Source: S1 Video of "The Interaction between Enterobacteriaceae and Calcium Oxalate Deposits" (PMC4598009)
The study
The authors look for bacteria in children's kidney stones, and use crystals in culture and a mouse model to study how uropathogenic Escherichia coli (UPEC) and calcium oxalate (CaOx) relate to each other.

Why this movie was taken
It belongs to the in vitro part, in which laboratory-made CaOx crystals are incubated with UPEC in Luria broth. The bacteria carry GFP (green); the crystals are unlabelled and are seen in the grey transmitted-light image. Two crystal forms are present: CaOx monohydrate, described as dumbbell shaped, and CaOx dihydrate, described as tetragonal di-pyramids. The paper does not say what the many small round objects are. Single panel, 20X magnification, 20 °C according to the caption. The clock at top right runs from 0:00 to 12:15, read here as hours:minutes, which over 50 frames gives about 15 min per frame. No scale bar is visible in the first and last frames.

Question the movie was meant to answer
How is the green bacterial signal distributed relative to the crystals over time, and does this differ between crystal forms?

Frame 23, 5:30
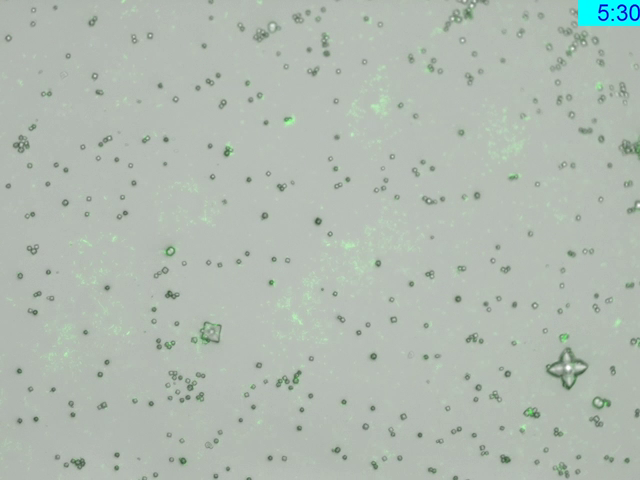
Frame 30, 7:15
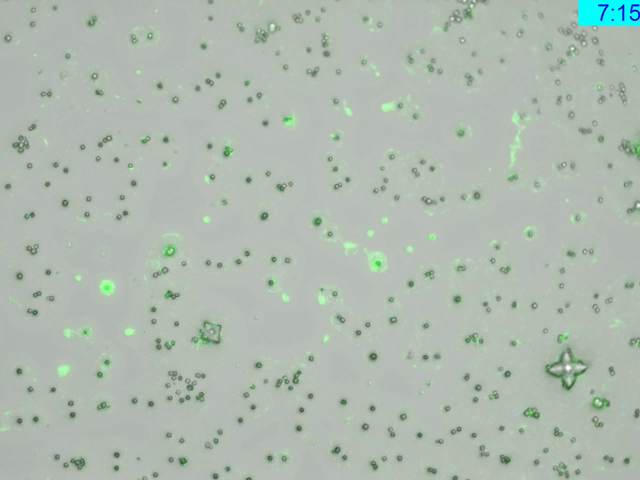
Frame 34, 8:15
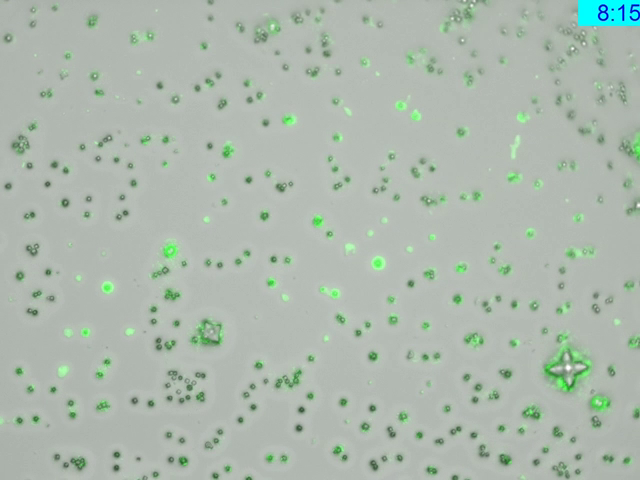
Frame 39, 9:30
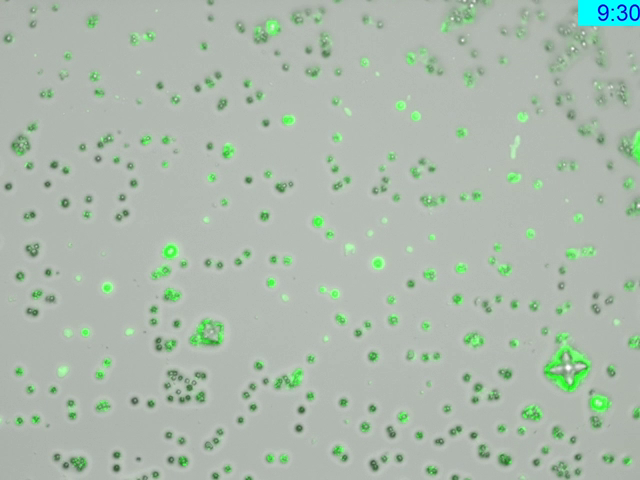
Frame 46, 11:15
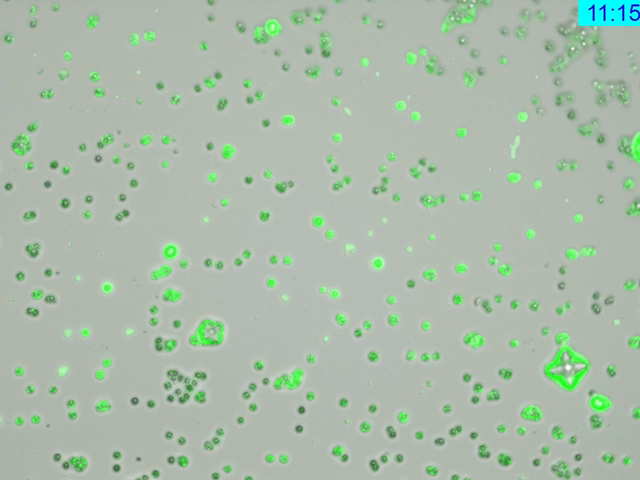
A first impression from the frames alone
Field-wide collapse of spread bacteria onto particles as curved-edged clearings open, as if a liquid film retreats. Frames: loose GFP communities on open ground are replaced within about 30 to 45 min by compact clumps, discs and strands. Smooth-edged clearings join up, pale rims shrink around the particles, and most bodies then gain GFP. Total GFP barely changes during the first part of this. Knowledge: receding contact lines carry loosely held cells and pin on obstacles. Inference: most of the final bacteria-on-crystal pattern may come from capillary gathering during film withdrawal, not from bacteria seeking or binding mineral. If so, the meaning of the endpoint co-localisation changes. Drying is the probable cause but is not shown.

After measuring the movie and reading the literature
Retreating liquid may sweep bacteria onto kidney-stone crystals
In one movie, bacteria spread between crystals are gathered, over about two hours, onto the particles and into small stranded clumps while smooth-edged clearings open, which looks like a thinning liquid leaving puddles around each particle, although liquid was not measured.

What could not be tested comes first: there is one movie and one field, no measure of liquid, and no dead-cell, bead or sealed-chamber control. The pattern is seen; its cause is inferred.

For six hours bacteria accumulate on particles and in loose communities on open ground. At clock 6:30 this reverses. Open-ground green falls to about a quarter by frame 36 while green beside particles climbs. Communities pull into discs, strands and clumps, in a steady, focused movie.

The grey image carries the strongest clue. Smooth-edged patches open and join. At frame 30, 48 of 62 lie farther from particles than typical open ground, as do 23 of 26 large ones. Pale rims shrink in 27 of 27 objects where a rim can be measured; in 19 more it cannot. Fifteen clumps lie off detected particles. Around one star-shaped crystal, green ends in nearly straight edges joining the tips, like a meniscus.

Among 193 small particles, those owning more open ground gain more green during the collapse (rho 0.54, or 0.56 in raw green). Outside it the relation is weak and mixed, -0.24 to +0.27, but not always absent. A diffusive sink would also produce it, so it supports the film reading only together with the geometry.

Best explanation: a liquid film thinned and broke up, perhaps by evaporation, gathering cells into puddles pinned on particles. The first reader overstated two points. Total green rises 43% between frames 26 and 30, and the field-wide event takes about two hours. Capillary gathering also explains where bacteria end up better than how bright they become, because near-particle green doubles after frame 34. From frame 36 raw green rises in 180 of 193 particle cores. From frame 30 it falls in 13 of 15 stranded clumps; two clumps rise, and red darkening exaggerates the on-particle rise over that longer interval. Growth, GFP maturation and packing remain open.

The paper presents the movie as aggregation around monohydrate from about six hours and dihydrate several hours later. Two clear dihydrate-like crystals brighten with typical small particles, though several other large objects are later, so that timing claim is questioned, not refuted. Fig 3 is a separate count and is not overturned. None of the passages, figures or supplements read reports the clearings.

Receding thin fronts are known to leave droplets round cells and inert beads (PMC6824842). This is a new case of a known effect and a caution against reading this one movie as binding alone.

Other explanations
1. Attraction or selective binding to mineral as main cause. For: Fig 3C counts more bacteria on monohydrate than on dihydrate, silicon dioxide or background; a diffusive sink fits the catchment relation. Against: smooth clearings, shrinking rims, 15 off-particle clumps, and coating of dihydrate-like crystals in this movie. Likelihood 0.1; may add to the film effect.
2. Contraction of a matrix or gel without a liquid edge. For: communities pull into clumps. Against: red-channel patches and rims across the field, also where little GFP is visible. Likelihood 0.05.
3. Drainage, a bubble or oil rather than evaporation. Same pixels, cannot be separated. About 0.15 of the 0.8 for a film.
4. Display, focus or codec artefact. Against: stable focus and position; raw green falls in 13 of 15 off-particle clumps (f30-50) but rises in 167 of 193 on-particle cores, so no single gain change fits. Likelihood 0.02.
5. Optical halo of growing dark clumps. For: late tight rims. Against: early clearings with median edge 18-22 px from particles. Likelihood 0.03.

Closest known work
NEAREST, opened in passages: PMC6824842, eLife 2019, bacterial survival in microscopic surface wetness. Same: a thin receding front clears the surface and leaves microdroplets pinned round cells, aggregates and inert 2 um beads; larger droplets favour survival. Differs: deliberate drying, other bacteria or beads, no CaOx. Left as new: the same kind of pattern in a movie published as bacterial aggregation on CaOx, with counts of clearings, rims and catchment. The physics is not new.
PMC4725831, opened in passages: film thickness and capillary pinning limit swimming on rough ceramic; no collapse onto particles.
Abstracts or openings only: PMC8076497 (review of microscopic wetness); PMC6037777 (oxygen limits GFP in biofilms); PMC6848068 and PMC5462744 (E. coli and CaOx growth and aggregation).

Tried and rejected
Texture threshold for cleared ground: confounded by smooth early ground. First catchment script failed on syntax, rerun. Near-particle sums can be cut off in crowded places, so repeated with 3 px cores and isolated particles. Catchment gains in control windows were small and mixed in sign, not zero. Two small-particle rim profiles were unusable; 19 of 46 larger objects had no measurable rim. Particle size did not predict half-rise time (rho 0.11, p 0.12), but larger catchment went with earlier rise (rho -0.33). Two clear dihydrate-like crystals half-rise at f34 and f36, small particles at a median of f35-36: no several-hour delay, but n=2 and the small particles' form is unknown. Other large objects are later (f38, 38, 40, 43) and the 100-200 px class has a median of f37.5, so a delay for some large objects is not excluded.

